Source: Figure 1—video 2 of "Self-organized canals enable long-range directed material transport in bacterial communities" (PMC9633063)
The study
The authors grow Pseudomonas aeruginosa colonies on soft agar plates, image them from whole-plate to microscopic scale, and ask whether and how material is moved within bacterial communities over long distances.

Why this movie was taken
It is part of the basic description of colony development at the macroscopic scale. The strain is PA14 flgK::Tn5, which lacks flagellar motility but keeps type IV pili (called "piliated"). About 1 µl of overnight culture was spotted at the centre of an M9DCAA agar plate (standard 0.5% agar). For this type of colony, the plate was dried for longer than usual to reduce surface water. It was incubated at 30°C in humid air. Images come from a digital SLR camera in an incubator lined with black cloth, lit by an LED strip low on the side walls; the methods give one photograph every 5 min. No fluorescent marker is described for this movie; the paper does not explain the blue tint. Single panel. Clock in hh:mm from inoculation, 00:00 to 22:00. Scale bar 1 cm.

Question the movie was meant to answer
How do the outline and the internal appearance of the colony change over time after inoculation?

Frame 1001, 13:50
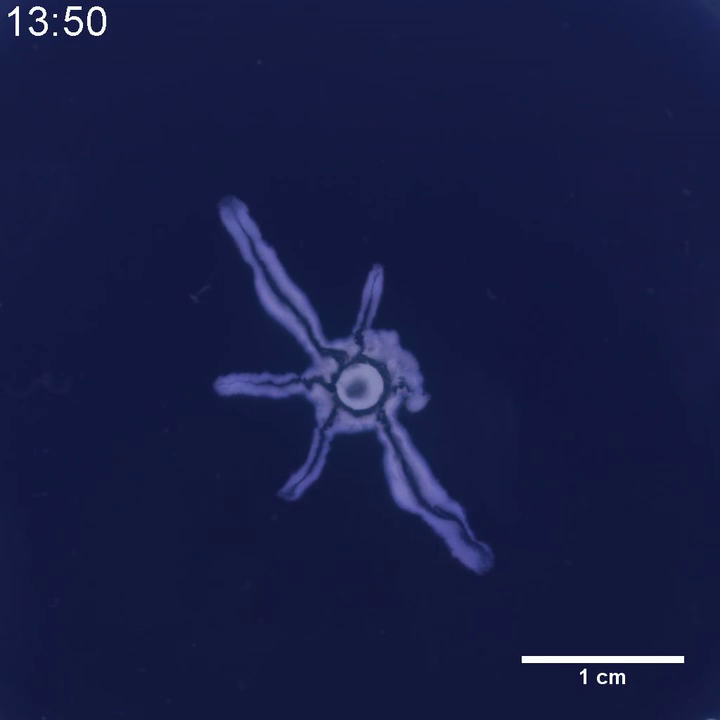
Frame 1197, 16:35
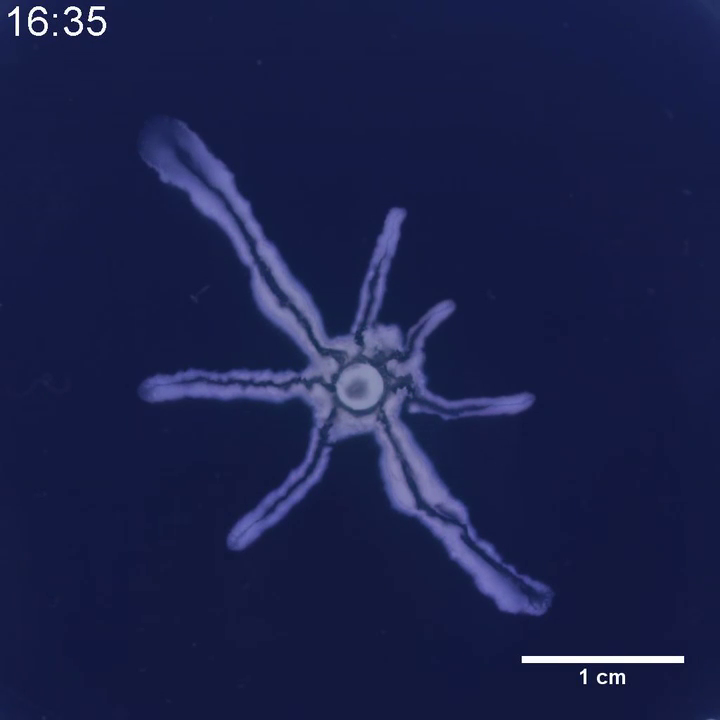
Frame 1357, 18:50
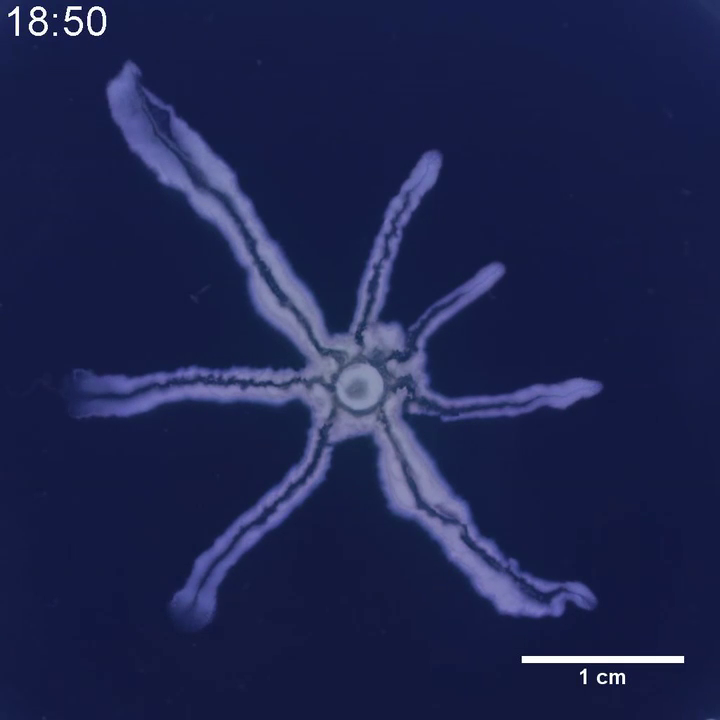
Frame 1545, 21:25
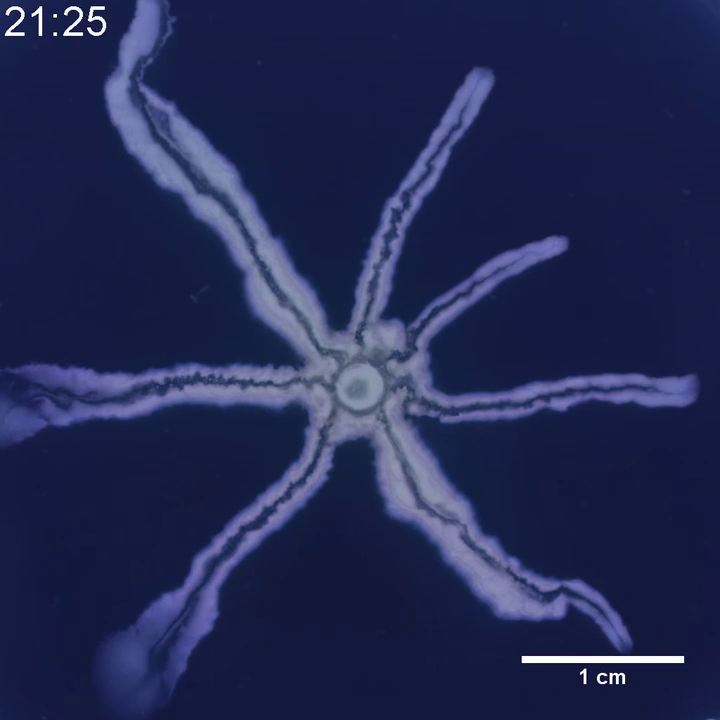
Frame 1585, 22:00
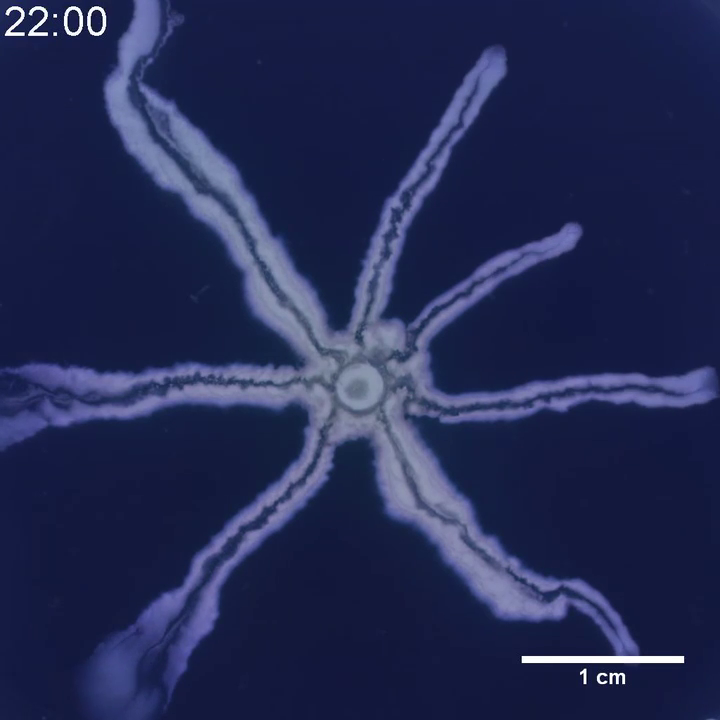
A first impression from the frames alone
Stalled fronts break out where the lane approaches the edge off-centre, so lane position may predict the breakout point. Seen: in the longest branch the hair-thin lane runs along one flank of the broad end by 18:10-18:50, and the new narrow tip leaves from the front on that side. In the opposite branch the frayed end breaks out at one corner (17:35-17:50) and the lane bends into it. The first bulbs of both branches also restart from one side (11:55-12:35), leaving a lane that runs obliquely through the old bulb in the opposite branch. Inference: if the lane delivers fluid or surfactant, the point it feeds would be the first to release from pinning. The lane could instead be redrawn after the breakout, so the order in time is decisive.

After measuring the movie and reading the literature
Inner channel only loosely predicts where tips restart
In one branching bacterial colony, the fluid channel lay beforehand on the side where a slowed branch tip moved on in two of three cases, but in the third the tip grew away from its visible channel, so the channel looks like a hint about side and not a reliable predictor of the point.

The decisive tests, many stalled tips, flow tracers and a diverted canal, cannot be run on these files. What follows is 3 breakouts from slowed fronts on two tips of one colony.

Each branch of this non-flagellated Pseudomonas colony carries a dark inner lane, which the source paper shows for such colonies to be a shallow, fast-flowing canal. The reader proposed that the lane's meeting point with the edge predicts where a stalled tip breaks out, and said order in time would decide.

The geometry is there in 2 of 3. In the longest branch, lane and dark window occupy the right flank from about 16:55, and the new narrow tip leaves on that side at 18:10-18:20. In the opposite branch the canal runs along the upper flank by about 15:50-16:05, and the upper corner leads from 16:35. 'Stalled' is too strong: these fronts slow to about 3 px per 10 min (roughly 1 mm per hour). The two early bulbs never stall, so they do not test the idea.

The third case goes the other way. From 17:15 to 17:35, in 5 of 5 photographs, the visible lane head lies 40-52° from the extending upper corner, and the finger lengthens by about 0.8 mm before a lane is clearly visible in it at 17:55-18:05. This is the breakout the reader cited. It is not a perfect counterexample: that finger had not fully stopped since 16:35, and the lower corner beneath the lane also advanced slightly. In the longest branch the dark flank was 40-60° from the moving point beforehand, but within 16° while the nub emerged.

Timing is split. Darkness behind the front matches past advance better than future advance in 3 of 5 measurable events, as expected if film is thin where the edge has just moved. The other 2 of 5, the slowed fronts that matter most, do not show this backward bias, which counts for the reader.

My reading, at about one in two, is that canal and edge share one shifting flow path and that an established off-centre canal may bias the side. Positions and order are seen; flow in these lanes and any cause are untested. Four other movies contain no restart: a canal fanning out behind a non-expanding edge, a steadily advancing tip, a wandering canal and a retracting one.

In what I read, the paper says delivered cells may contribute to expansion but that canals need not coincide with it, and does not compare lane with breakout. The nearest opened paper is Mycobacterium smegmatis sliding, where liquid-cored protrusions sprout from damaged tips or edges. What remains new is a small, mixed, unmanipulated association.

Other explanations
(1) The lane feeds and sets the release point (reader). For: A on the correct side about an hour ahead, B1 matched, A and B not backward-biased in time. Against: B2, 5 of 5 photographs mismatched; A 40-60° off before the nub. Flow too fine for this camera could feed the finger unseen. About 0.25.
(2) The lane is only a trace of earlier advance. For: 3 of 5 lag curves; B2 lane redrawn. Against: A and B1, where the flank lane comes first. About 0.1.
(3) Local agar wetness, roughness or edge thickness decides; the lane is incidental. For: frayed front in B; breakouts at corners of blunt ends. Against: nothing measured either way. About 0.13.
(4) Imaging artefact. Against: outline moves 5-20 px over successive photographs while the scale bar and specks stay put. About 0.02, though the darkness measure mixes thin film with lane.

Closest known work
Nearest opened: PMC12568390 (passages read), Mycobacterium smegmatis hydraulic sliding. Same: a free-flowing liquid core reaching almost to the tip; new protrusions start where a tip or edge is damaged. Differs: species, pellicle-covered core, breaks made by hand, no channel-offset test.
PMC9633063 (source, passages read): same colony and canals; suggests delivered cells may contribute to expansion; no angular or time-order comparison found.
PMC10327653 (passages read): P. aeruginosa tendril tips and surfactant boundary expand together (r = 0.99); flagellated swarm, no internal lane.
PMC10540860 (opened, keyword search only): review; passage returned concerns tendril direction by rhamnolipid sensing.
PMC9629828, PMC4613199, PMC6491038, PMC12632270: search entries, not opened.
Left as new: only the spontaneous, unmanipulated comparison of lane side with breakout side, in 3 breakouts on two tips.

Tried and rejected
Automated darkest-point angle as the sole lane measure: confuses thin film and rim with the lane (jumps to ±80° in A and B; a fixed false column at -32° in D before frame 796), so enlarged pictures were also used. West branch: the measure failed (pivot misplaced, undefined values); judged only by eye, where a lower-left lobe forms as the branch leaves the frame. Lower-left branch: widening tip, roughly central lane, no stall, so not a test. First kymograph script failed on empty values, rerun as a check. Withdrawn from my first version: that D's lane head is clearly off-centre; that A converges only after breakout; that B2 is a clean restart. No significance test: events are few and on smoothly varying fronts.

